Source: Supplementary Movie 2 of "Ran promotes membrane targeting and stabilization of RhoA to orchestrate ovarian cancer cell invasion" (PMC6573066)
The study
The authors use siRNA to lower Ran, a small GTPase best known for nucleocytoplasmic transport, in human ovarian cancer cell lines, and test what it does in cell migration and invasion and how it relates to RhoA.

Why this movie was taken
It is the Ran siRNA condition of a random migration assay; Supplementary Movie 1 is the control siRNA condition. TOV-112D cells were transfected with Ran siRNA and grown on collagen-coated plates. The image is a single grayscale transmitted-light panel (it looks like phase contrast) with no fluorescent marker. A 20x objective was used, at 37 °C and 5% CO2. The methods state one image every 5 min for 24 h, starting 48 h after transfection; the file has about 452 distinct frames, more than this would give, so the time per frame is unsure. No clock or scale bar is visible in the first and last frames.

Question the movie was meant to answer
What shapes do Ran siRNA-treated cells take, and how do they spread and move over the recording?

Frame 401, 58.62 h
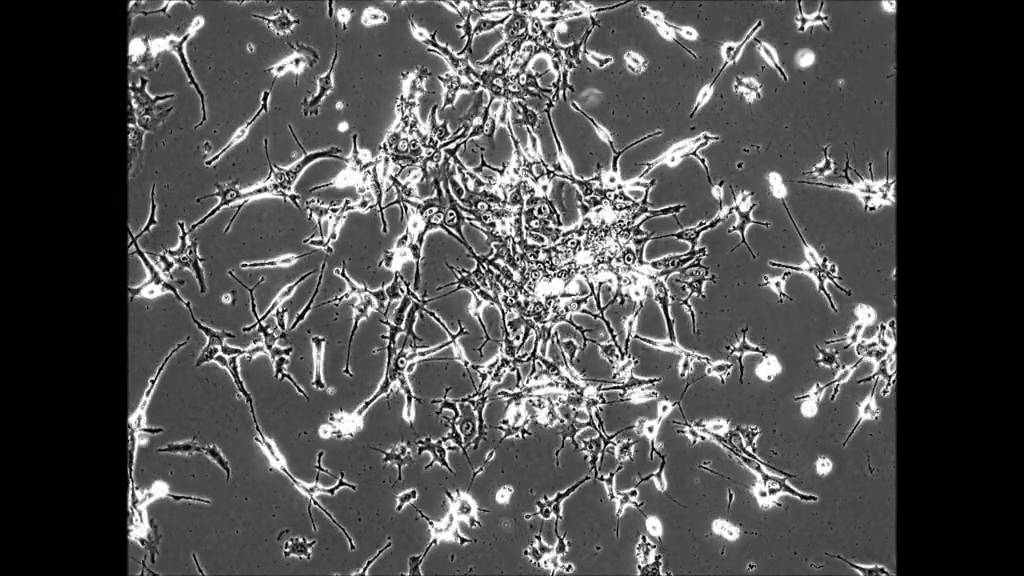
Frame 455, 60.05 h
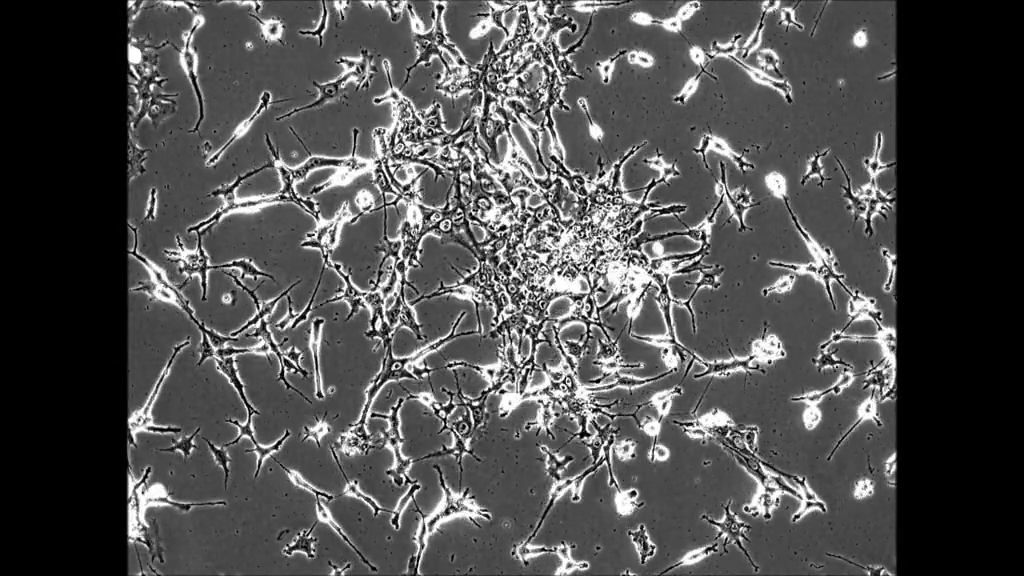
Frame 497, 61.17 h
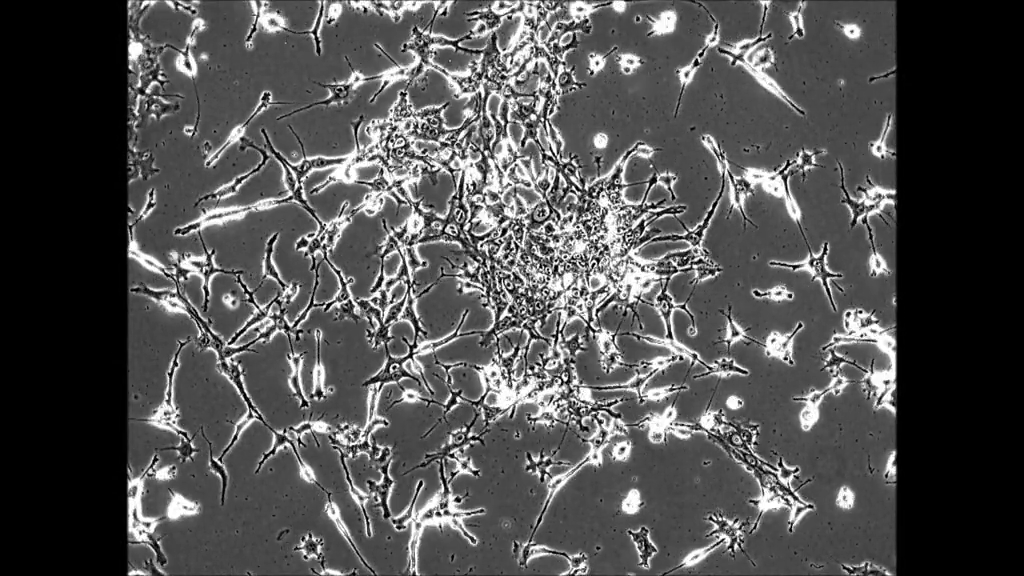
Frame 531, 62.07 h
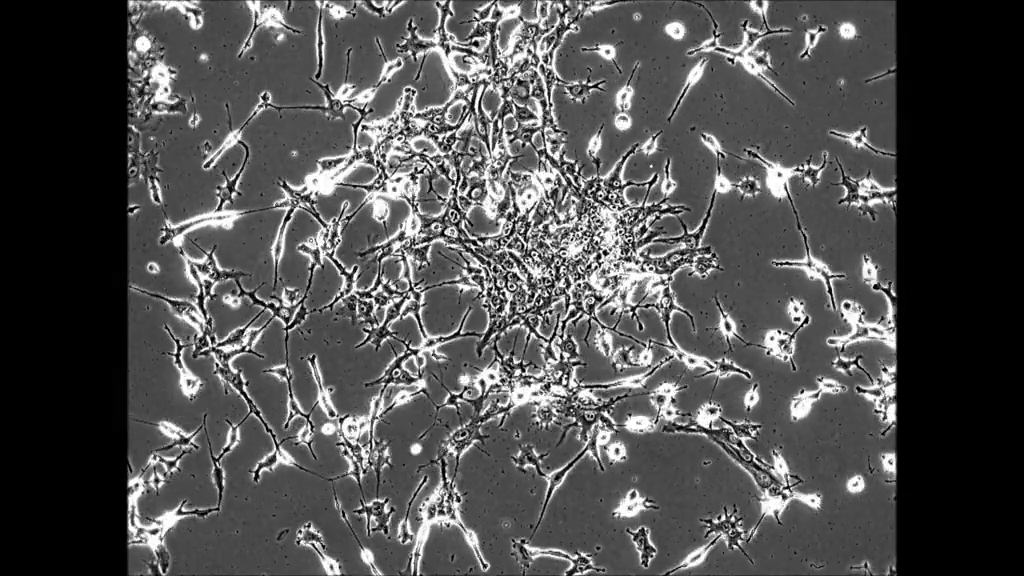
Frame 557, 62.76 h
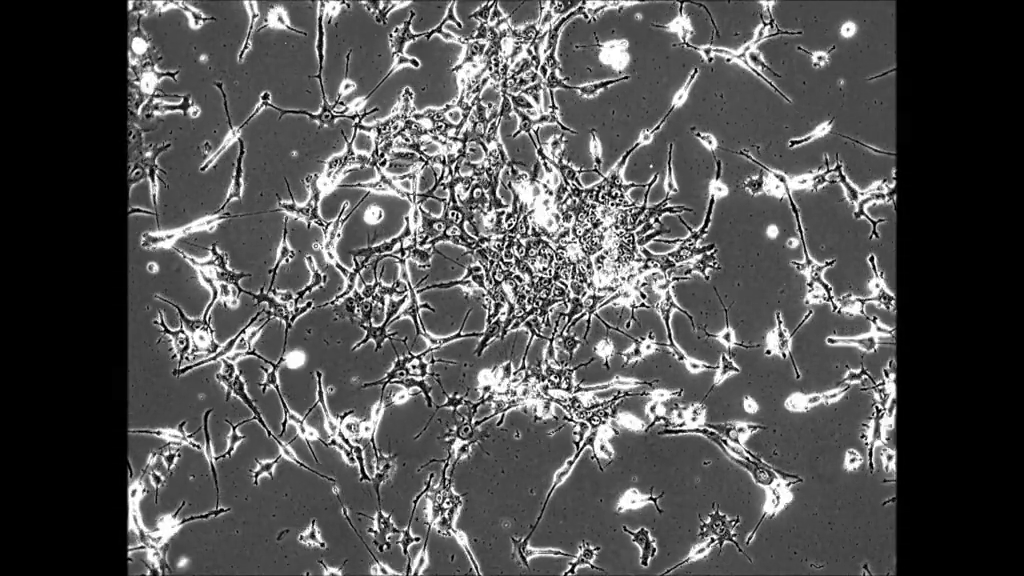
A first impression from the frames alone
Furrow forms, then regresses, leaving one cell with two nucleus-like bodies. Seen: the star rounds on retraction fibres, narrows into two lobes, loses the constriction within about 10 nominal minutes amid blebbing, and respreads as one cell with two bodies side by side to about 69.2 h. Established: RhoA drives the contractile ring and Ran supports spindle assembly. Inference: the ring was assembled but could not be maintained, so weak RhoA activity may link the unretracted arms and the failed division. Chromatin trapped in the furrow or a spindle fault could do the same. One event gives no rate.

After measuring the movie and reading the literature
A Ran siRNA-treated cell fails to divide
In a film of ovarian cancer cells given Ran siRNA, one cell rounded up, briefly pinched into two lobes, and then flattened again as a single cell with two nuclei; why it failed is not known.

Tests of cause come first: none could be run. There is no chromosome, spindle or RhoA signal and no rescue film, and one control movie cannot give a rate. The claim kept is one cell in one movie.

That cell is clear. It begins as a many-armed star with one nuclear outline. A small neighbour touches it and leaves before mitosis. From frame 375 it becomes a bright sphere on retraction fibres. At 401 it has two lobes; by 403-405 they have merged; blebbing and flattening follow. Two nucleus-like bodies then appear in one outline and remain to about frame 801, with no daughter leaving. Failed cytokinesis is the best reading, at about 95%.

The first reader inferred a ring that formed but was not maintained because RhoA was weak. This is untested. The furrow looks shallow, with the waist at 93-94% of lobe width, but about a quarter of control flags measure the same or shallower, so depth decides nothing. Rounding lasted 13 kept frames against a control median of 4, which leans toward an upstream spindle or midzone fault. Four of 114 control flags lasted as long, the frame intervals may differ, and another treated cell divided into two without that delay. The target also measured large for a mitotic cell, so it may have been abnormal beforehand.

The control both supports and limits the finding. I recognised no matching regression in about 110 divisions, though daughters were not tracked individually. But a binucleate control cell is there by frame 361, and a giant control cell divided abnormally before coming apart. Spontaneous failure therefore remains likely enough to matter. In the Ran film about five divisions were scorable, one of which failed.

The paper uses this film for spreading, motility and tails, and reports no significant proliferation defect. Fig. 5, Supplementary Fig. 1 and the searched review file do not report division failure. The paper does show lower RhoA after Ran knockdown, which keeps the RhoA idea open. Furrow regression leading to binucleate cells is well known; the nearest source I opened is the review PMC6784142. A paper on active Ran and anillin in cytokinesis is known to me here only by title.

Verdict: observation confirmed in one cell, cause cannot be told, a new case of a known kind. H2B, tubulin and active-RhoA imaging in control, knockdown and rescue cells would settle it.

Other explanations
Causes, given failed cytokinesis:
1. Ring not maintained because RhoA is low (first reader), about 20%. For: RhoA protein falls after Ran knockdown (Supplementary Fig. 1c, d, f, TOV-1946 cells); RhoA drives the ring (established). Against: RhoA was not imaged here, another treated cell divided, and low RhoA does not directly explain long rounding.
2. Spontaneous failure in a tumour line with abnormal cells, about 25%. For: a binucleate control cell and a giant abnormal control mitosis; the target cell measured large. Against: no matching regression recognised in about 110 control divisions.
3. Chromatin trapped in the furrow, about 10%. Not testable in phase contrast.
4. Other, such as poor cell health or off-target siRNA effects, about 5%. For: many cells round up in this movie. Against: this cell stays spread and alive for hundreds of frames.
Readings in which cytokinesis did not fail, together about 5%: overlapping or fused neighbour (one nucleus before, visitor leaves) or slippage without a furrow (two lobes seen at 401).

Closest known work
Nearest opened: PMC6784142 (passages), a review. Same: furrows that start and then regress, and multinucleate or binucleate cells, when MgcRacGAP/CYK-4 or midzone signals are lost. Differs: not Ran siRNA or ovarian cancer cells.
PMC9968026 (passages), a review: Ran/TPX2 silencing causes cell cycle arrest and death; disrupting survivin-Ran gives uneven spindles in tumour cells. Its references list Beaudet 2017, 'Active Ran regulates anillin function during cytokinesis', seen by title only; one attempted id was not in the open collection.
PMC6573066 (source): same film; division failure not scored.
Search openings only, not opened: PMC10185344 (ROCK inhibition, binucleation by cytokinesis failure); PMC8755527 (Ran inhibition and aneuploidy in ovarian cancer).
Left as new: one filmed example in a Ran siRNA-treated TOV-112D cell, with no rate and no mechanism.

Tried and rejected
- Neighbour fusion or overlap: not supported by earlier frames.
- Division detector (round, then elongated): found the target and about 110 control divisions, but most of its 101 Ran-movie flags are not divisions; no rate, and the Ran-movie duration distribution (median 12) is unusable.
- Shallow furrow as evidence of a weak ring: dropped, since about a quarter of control flags measure as shallow or shallower.
- Giant control cell as a matching regression: not accepted, because it later came apart.
- Rate comparison, about 1 of 5 against 0 of about 110: no test claimed; the event was chosen because it failed, and outcomes were judged by eye without blinding.
- Correction to my first draft: the control median rounding time is 4 kept frames, not 5; its cause probabilities summed to more than 100%.

